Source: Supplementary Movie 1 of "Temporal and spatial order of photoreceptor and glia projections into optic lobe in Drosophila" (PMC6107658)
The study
The authors label small groups of photoreceptors in the Drosophila larval eye disc and follow their axons through the optic stalk, which connects the eye disc to the brain, into the optic lobe. They also study the glia that wrap these axons.

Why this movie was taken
It follows labelled axons over time in the optic stalk of a live eye-brain complex cultured ex vivo. The photoconvertible protein Kaede is expressed in R3/4 photoreceptors (probably mδ0.5-GAL4 > UAS-Kaede; the legend does not give the genotype). Cyan is unconverted (green) Kaede; red is Kaede converted by a 405 nm laser in selected cells. Conversion is irreversible, but newly made Kaede is green. The single panel is an optical section of the stalk, imaged by confocal microscopy every 10 min for about 16 h (printed clock 0:00:00 to 15:39:60). Scale bar 20 µm. The frames do not label which side is apical or basal.

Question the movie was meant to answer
Where do the labelled axons lie within the optic stalk, and does their position change over time?

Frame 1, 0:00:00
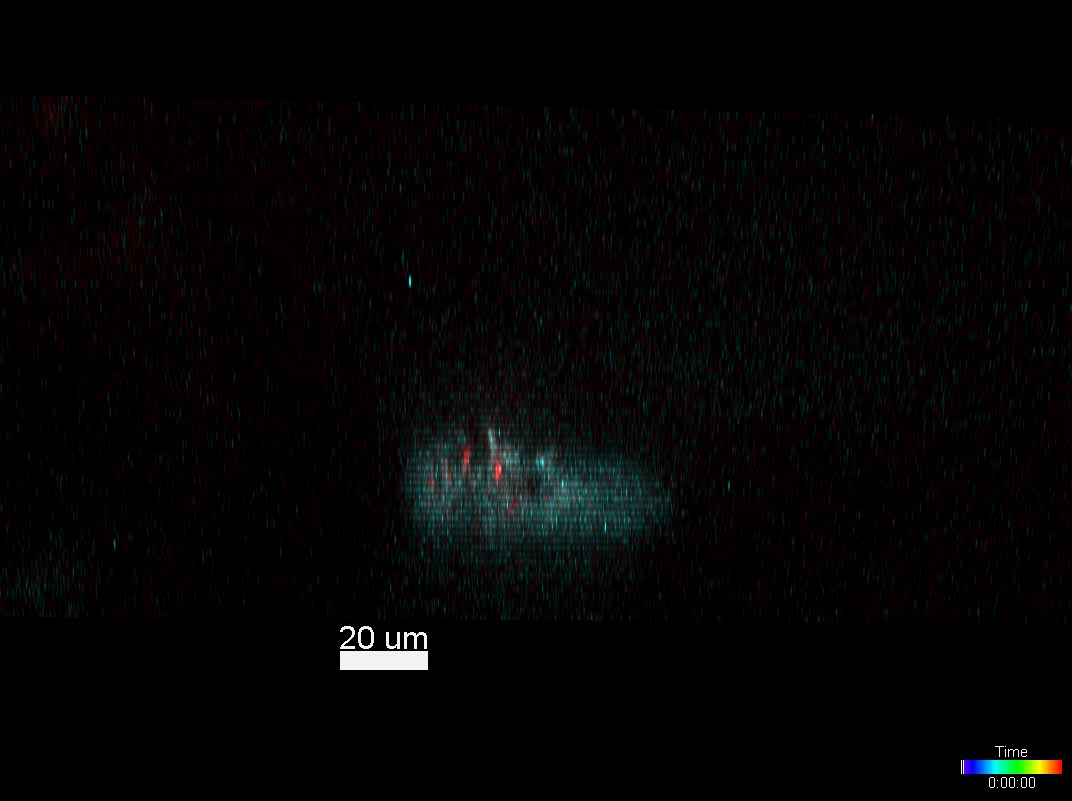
The optic stalk is the only route for photoreceptor axons from eye disc to brain, and here it appears to be cut across, so each axon bundle should show as a spot. In the larval disc, photoreceptors differentiate in rows behind the advancing morphogenetic furrow. Each ommatidium sends its axons out as a fascicle, so older and younger axons enter the stalk in sequence. Glia move the other way, from the stalk into the disc; there some become wrapping glia, whose membrane extends back along the axons through the stalk [PMC8722191, PMC7595039]. Kaede conversion marks a chosen cohort of R3/4 cells: converted protein from their cell bodies fills their axons and persists, while newly made Kaede stays unconverted. The experiment can therefore ask whether an existing cohort keeps its place as the stalk matures and, perhaps, as younger axons join.

At the start, unconverted Kaede spreads diffusely through a flattened profile roughly 60 µm wide, though some of this haze may be background or out-of-focus light. Converted Kaede is concentrated in two compact bundles close to one broad face. Two fainter traces lie toward the nearest edge and one lies deeper, so the cohort forms a loose row about 18 µm across within one half of the stalk. A neighbouring streak carries both forms, suggesting incomplete conversion or fresh synthesis. A small Kaede-free gap beside the bundles could hold glia or unlabelled axons.

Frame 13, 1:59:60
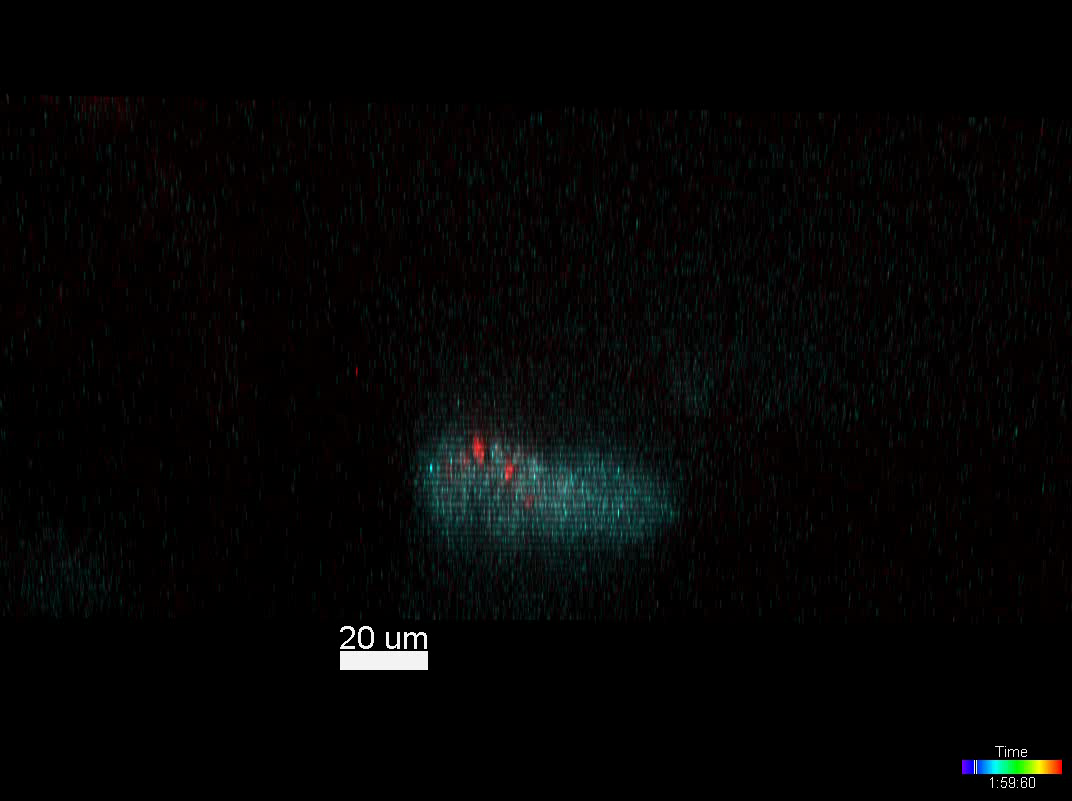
The converted cohort largely keeps its place in the stalk over these two hours. The two main bundles shift a few micrometres together with the stalk's outline, so most of that is tissue drift, and they stay about 7 µm apart. The bundle nearer the stalk edge may sit slightly closer to the broad face, but only by about 2 µm. Held positions fit axons fasciculated and probably constrained by neighbours and glial wrapping.

That outer bundle carries more converted Kaede than at the start, and a fainter third trace deeper in the stalk is more distinct, making an oblique row. Since conversion was done beforehand, Kaede is probably still spreading into the axons from their cell bodies, though a slightly different section plane could do the same. The mixed-Kaede streak has shortened and dimmed.

The Kaede-free gap fills within the first hour. A glial cell may have moved on, or labelled axons closed in, but no label identifies it, and a section shift is possible.

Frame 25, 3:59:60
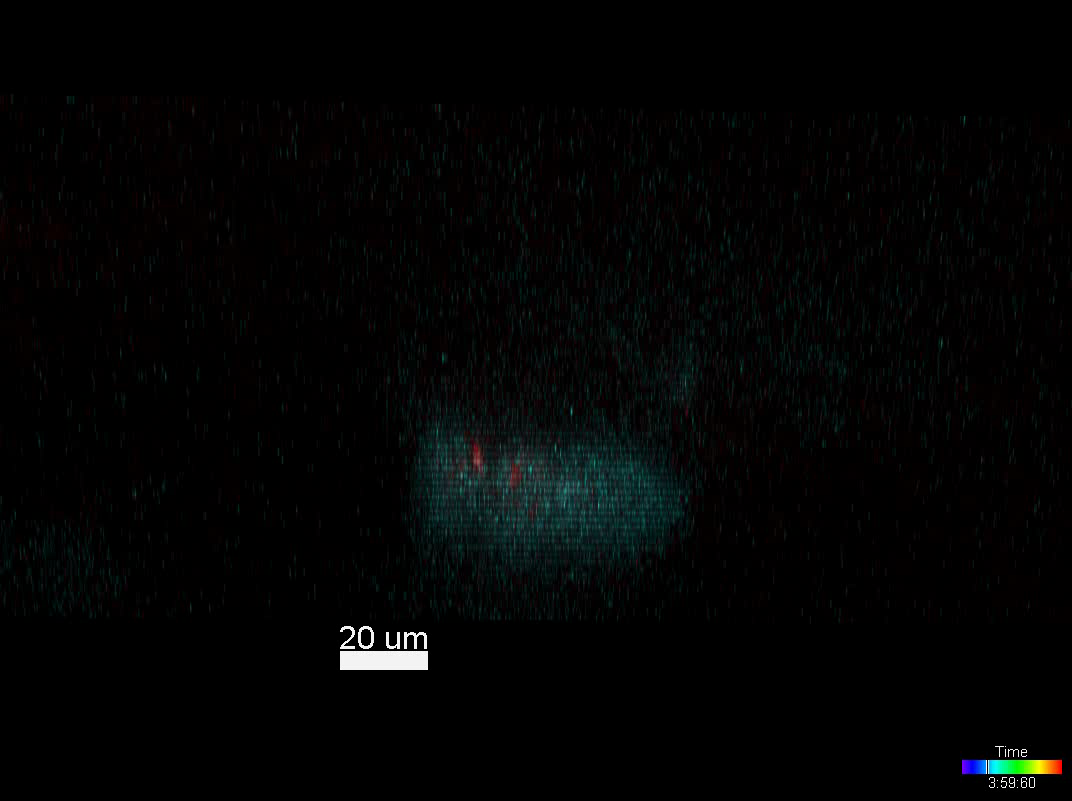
The converted cohort stays in the same half of the stalk, but its axon bundles are no longer quite as tightly packed. The two main bundles separate by a further 1-2 µm, mostly after the first 40 minutes, and they keep their order. A narrow Kaede-poor cleft shows between them for part of this time, so a glial process or unlabelled axons may be pushing in, though neither is labelled.

The outer bundle stays about 3 µm beneath its local surface, but the flank toward the nearest edge now stands about 4 µm above that surface, against about 1 µm before. The cohort is therefore starting to sit in a shallow recess. R3/4 axons joining that flank could raise it, but the stalk profile also looks thicker and blurrier, so a tilt or loss of focus could mimic this.

Both Kaede forms dim, chiefly in the second hour: converted Kaede in the main bundles falls by about half and unconverted Kaede by about a third. A loss shared by both forms points to focus or detection more than to axon loss. Bleaching or dilution along the axons may add to the converted signal's larger fall.

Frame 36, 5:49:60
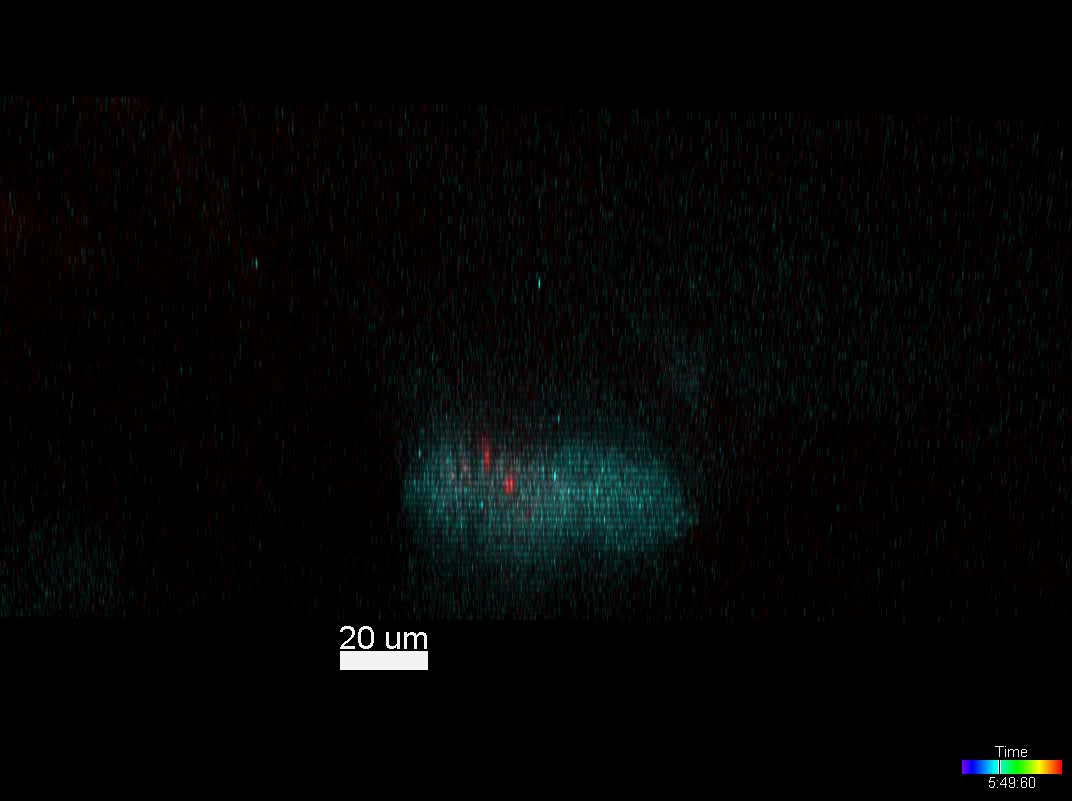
The converted axon bundles draw back together across the stalk, reversing the earlier loosening. The sideways gap between the two main bundles shrinks steadily from about 8 to 5 µm, while their depth difference grows from about 4 to 6 µm. They keep their order but now stand in a steeper row. The outer bundle comes to lie about 3 µm farther from the nearest stalk edge, and the two fainter converted traces on that side move inward by 1.5-2 µm as well. Slow, steady rearrangement suggests that neighbouring axons or glia are repacking the fascicles, and extra R3/4 axons could be pushing from the edge side. The stalk profile widens slightly too, so twisting or tilting of the stalk remains possible.

Both Kaede forms stay dim until about 4:40, then brighten together by 5:00 as the bundles sharpen. Such a fast joint recovery points to focus or detection rather than new protein. Converted Kaede in the outer bundle regains only about half its earlier peak, so some bleaching or dilution remains possible. The converted axons persisted through the dim period.

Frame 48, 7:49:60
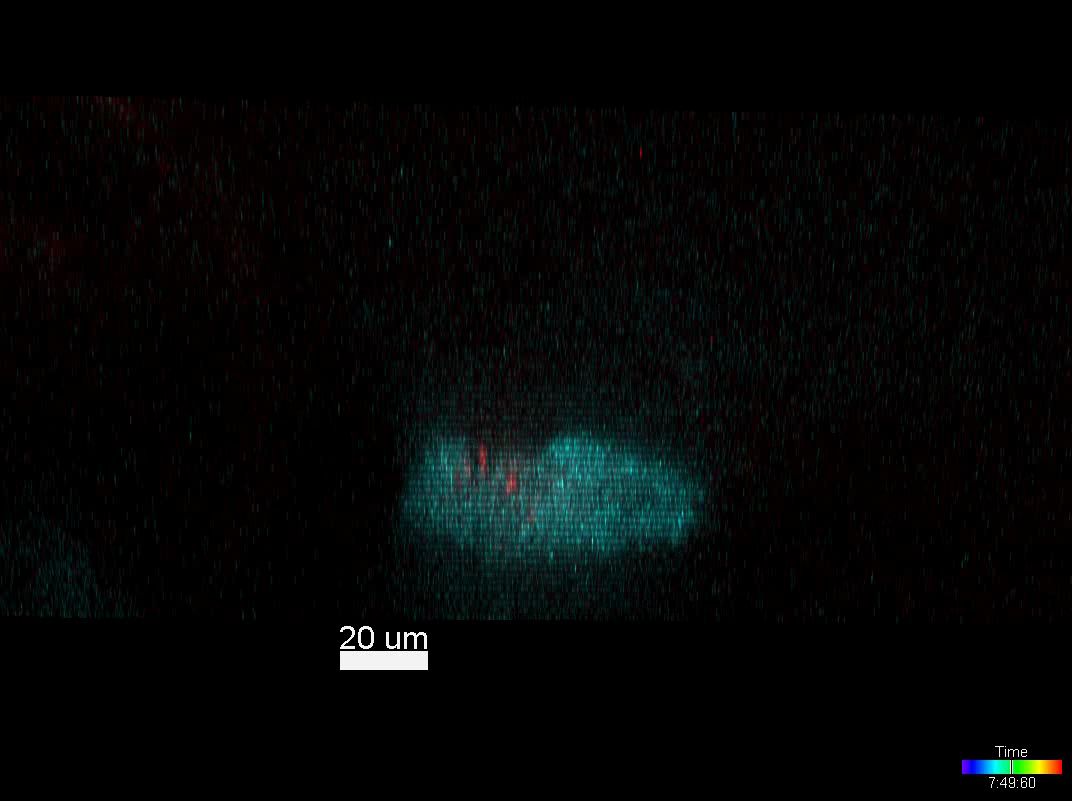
The stalk gains unconverted Kaede on both sides of the converted cohort, while the cohort itself stays in place and dims slightly. The stalk also thickens by about 2 µm on the cohort's deep side. The two forms now diverge, so focus alone is a poor explanation. R3/4 cells are probably supplying fresh Kaede, either to existing axons or through younger axons joining. Bleaching or dilution may be lowering the converted signal, which falls by only about a tenth to a sixth.

From about 6:50, the axons on the far side of the cohort form a brighter, outward-bulging lobe, leaving a Kaede-poor notch in the nearby broad face beside the converted bundles. Glia or unlabelled axons could occupy it, or the flanks may simply have grown around it; a changing section remains possible.

The two main bundles move apart sideways by only 1-2 µm, undoing part of their recent approach, and keep their order. A faint deeper bundle extends their oblique row. The faint traces toward the nearest edge lie another 1-2 µm farther from it.

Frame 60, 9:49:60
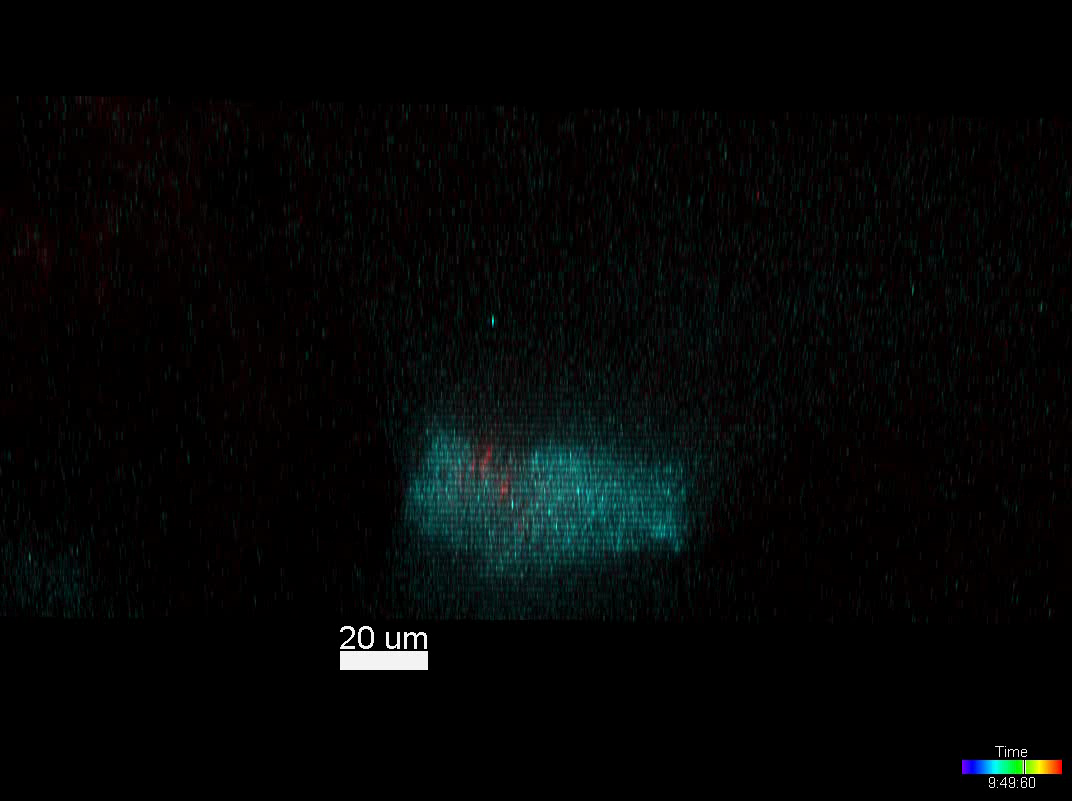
The converted axons crowd closer together across the stalk but stay in the same half and the same order. The sideways gap between the two main bundles falls from about 6 to 4 µm, with most of the change between 8:30 and 9:20, while the inner one comes to lie slightly deeper relative to the outer. The spacing has now tightened twice, but the cohort's place relative to the nearest edge changes in one direction. The outer bundle and the two fainter traces beyond it end 2-3 µm farther from that edge, which itself moves outward, while the inner bundle keeps its distance. Added R3/4 axons on the edge side could do this, or the stalk may be spreading there.

The stalk changes shape alongside. The bulging lobe on the far side of the cohort flattens, the Kaede-poor notch becomes narrower and shallower, and the tapered far edge turns blunt. Such coordinated changes probably reflect deformation or tilting of the whole stalk, though glia repacking the axons is possible. The lobe's retreat weakens the earlier suggestion that it reflected newly joined axons.

Converted Kaede falls by roughly a third in the inner bundle, while the outer bundle holds its signal but looks more smeared. Its axons may be spreading slightly, or simply crossing the section obliquely.

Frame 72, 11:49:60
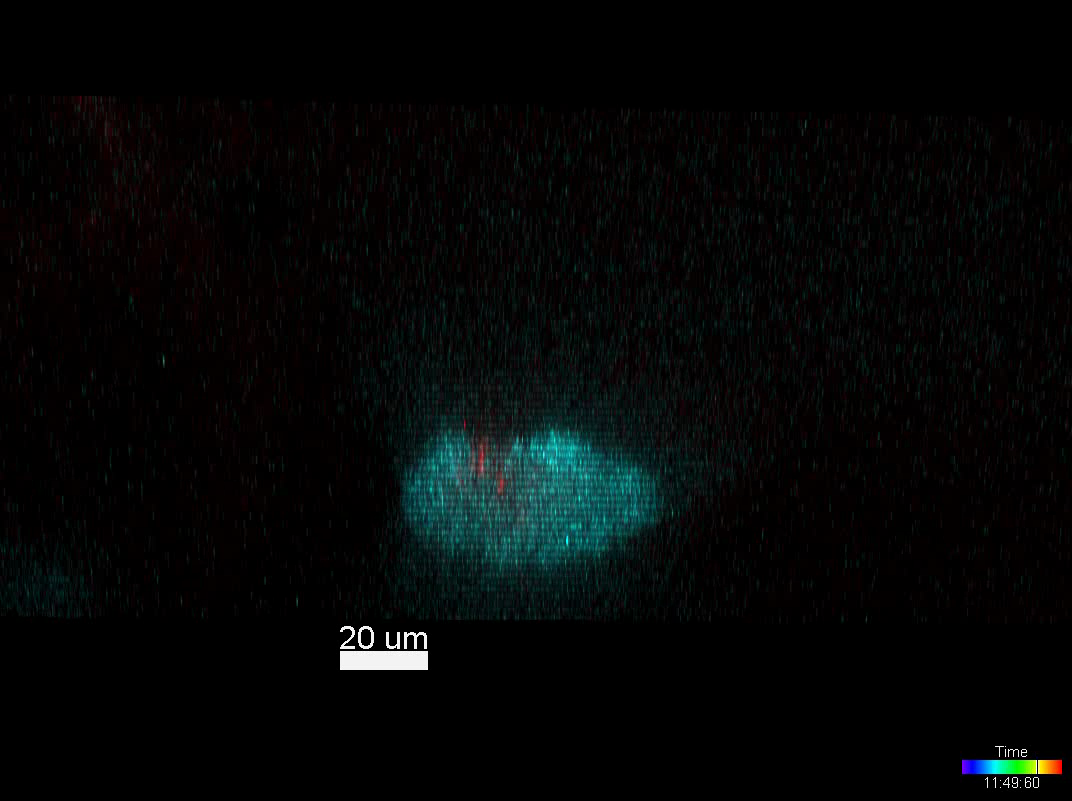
The converted R3/4 axons hold their place while the part of the stalk beyond them, which carries only unconverted Kaede, reshapes. Their two main bundles keep their order and a sideways gap of about 4 µm, so the repeated loosening and tightening has paused. A fainter converted trace toward the nearest edge closes to about 2 µm from the outer bundle, so the two now look like a pair of strands. The far edge meanwhile draws in by about 6 µm, losing its blunt corner mainly between 10:50 and 11:10, and the axons beyond the cohort bulge outward again as the stalk becomes more compact. Because the near half barely moves, local repacking of axons by adhesion or glial wrapping now seems at least as likely as the whole-stalk deformation suggested earlier, though a twist or changed section could contribute.

From about 11:10, a narrow strand of unconverted Kaede stands apart from the bulging lobe, beside the Kaede-poor notch. It is probably a fascicle partly separated by glia or unlabelled axons, or a newly arriving one; neither can be identified here. The cohort appears slightly more central only because the far edge retreated.

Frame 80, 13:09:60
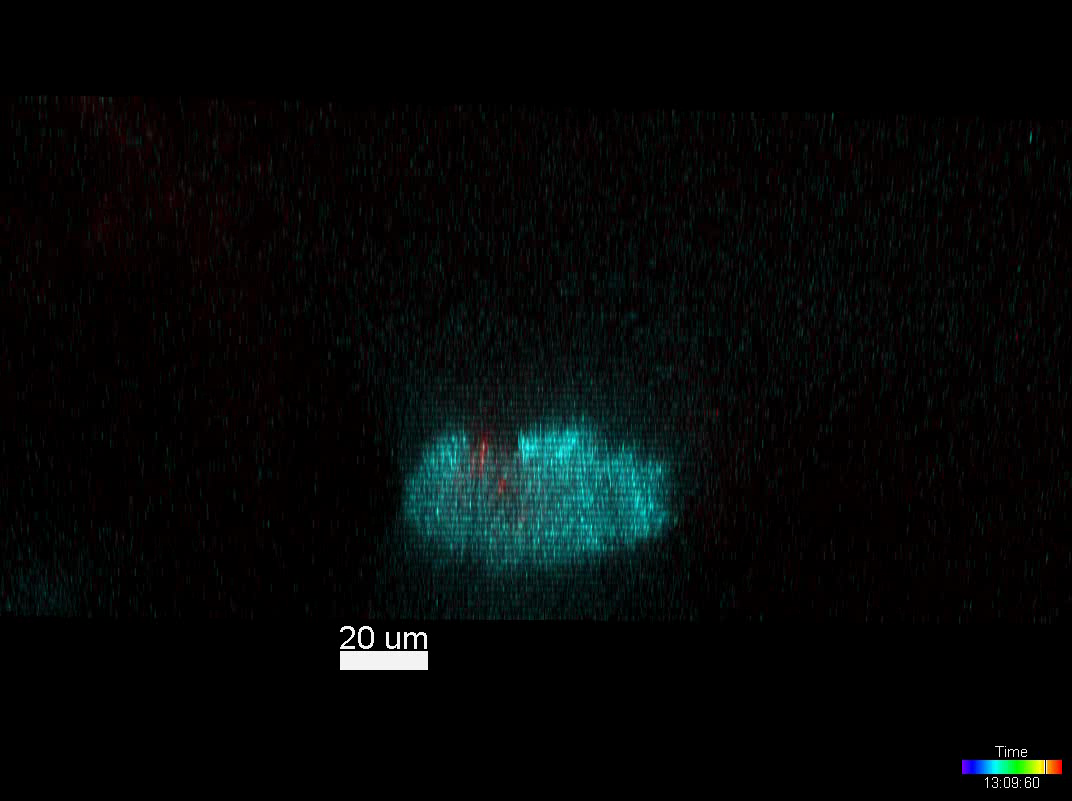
The R3/4 axons beyond the cohort repack into a broader, brighter lobe, while the converted axons still hold their place. Their two main bundles stay about 4-5 µm apart sideways and keep their order and depth to within about a micrometre, so the cohort remains stable beside a mobile neighbour.

The separate strand beside the notch fades by 12:19. At 12:29-12:39 the lobe appears as two bright clusters with a thin cleft, and by 12:59 these merge into one block with a sharp border on the notch. Fascicles are probably joining by adhesion, with glia or unlabelled axons keeping the notch Kaede-poor. Unconverted Kaede brightens mainly in the lobe and far flank, which fits fresh protein or added axons better than uniform refocusing, though a section shift could contribute.

The far edge first draws to a point, then moves out to end about 2-3 µm beyond its earlier position and turns blunt and shouldered. The compaction noted last time was therefore partly temporary.

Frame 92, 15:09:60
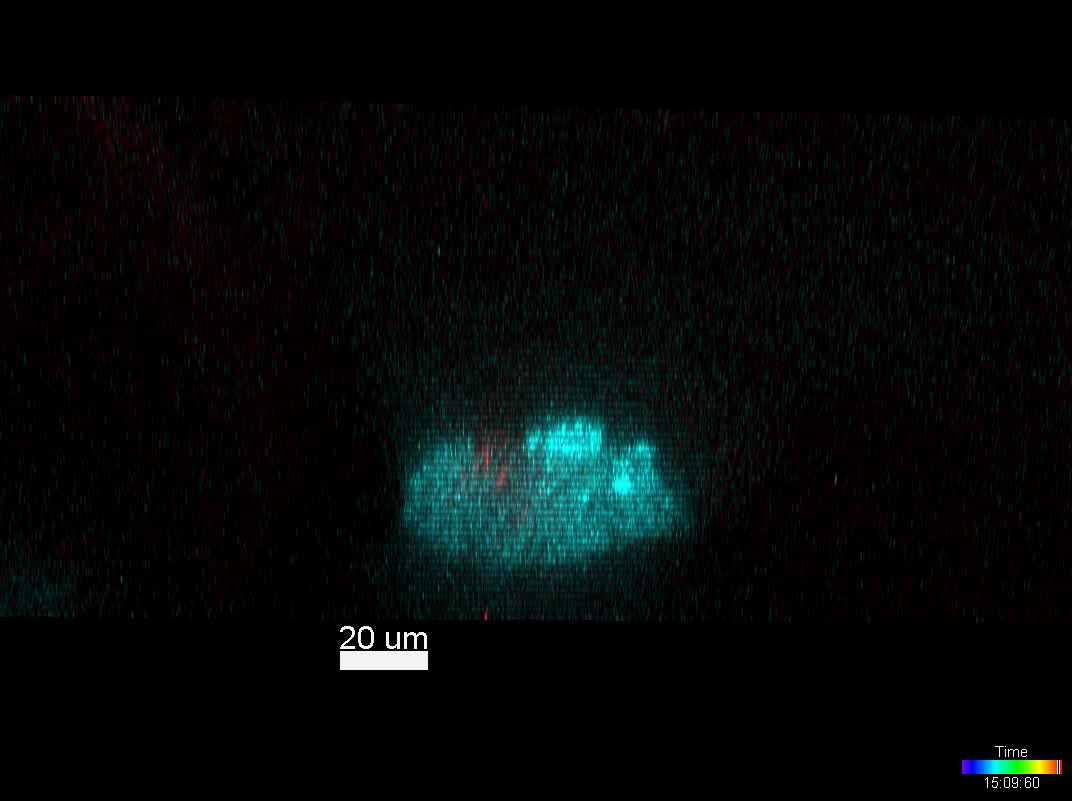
The R3/4 axons beyond the converted cohort sort into more distinct bundles. The lobe beside the notch brightens by nearly half and shifts about 2 µm away from the cohort. Unconverted Kaede also gathers in the far flank from about 13:20-13:40, then this patch moves about 5-6 µm toward the lobe while condensing into a compact spot by 15:09. A Kaede-poor cleft opens between the two. Unconverted Kaede on the cohort's near-edge side rises by only about a tenth, so uniform refocusing does not explain the change. Axons are probably packing into fascicles, perhaps with fresh Kaede or newly arrived axons and with glia in the cleft, though neither newcomers nor glia are identified. A thin strand deeper in the far half, seen at 14:09-14:29, may be a fascicle crossing the section.

The far edge extends 3-4 µm, mostly between 13:29 and 13:59, and tapers again, so its blunt shoulder was temporary.

The converted bundles keep their order and roughly their signal, about 4 µm apart sideways. Their depth separation falls from roughly 6-7 to 5 µm, though axial blur makes this uncertain. After 15 hours, the cohort still occupies its original half of the stalk.

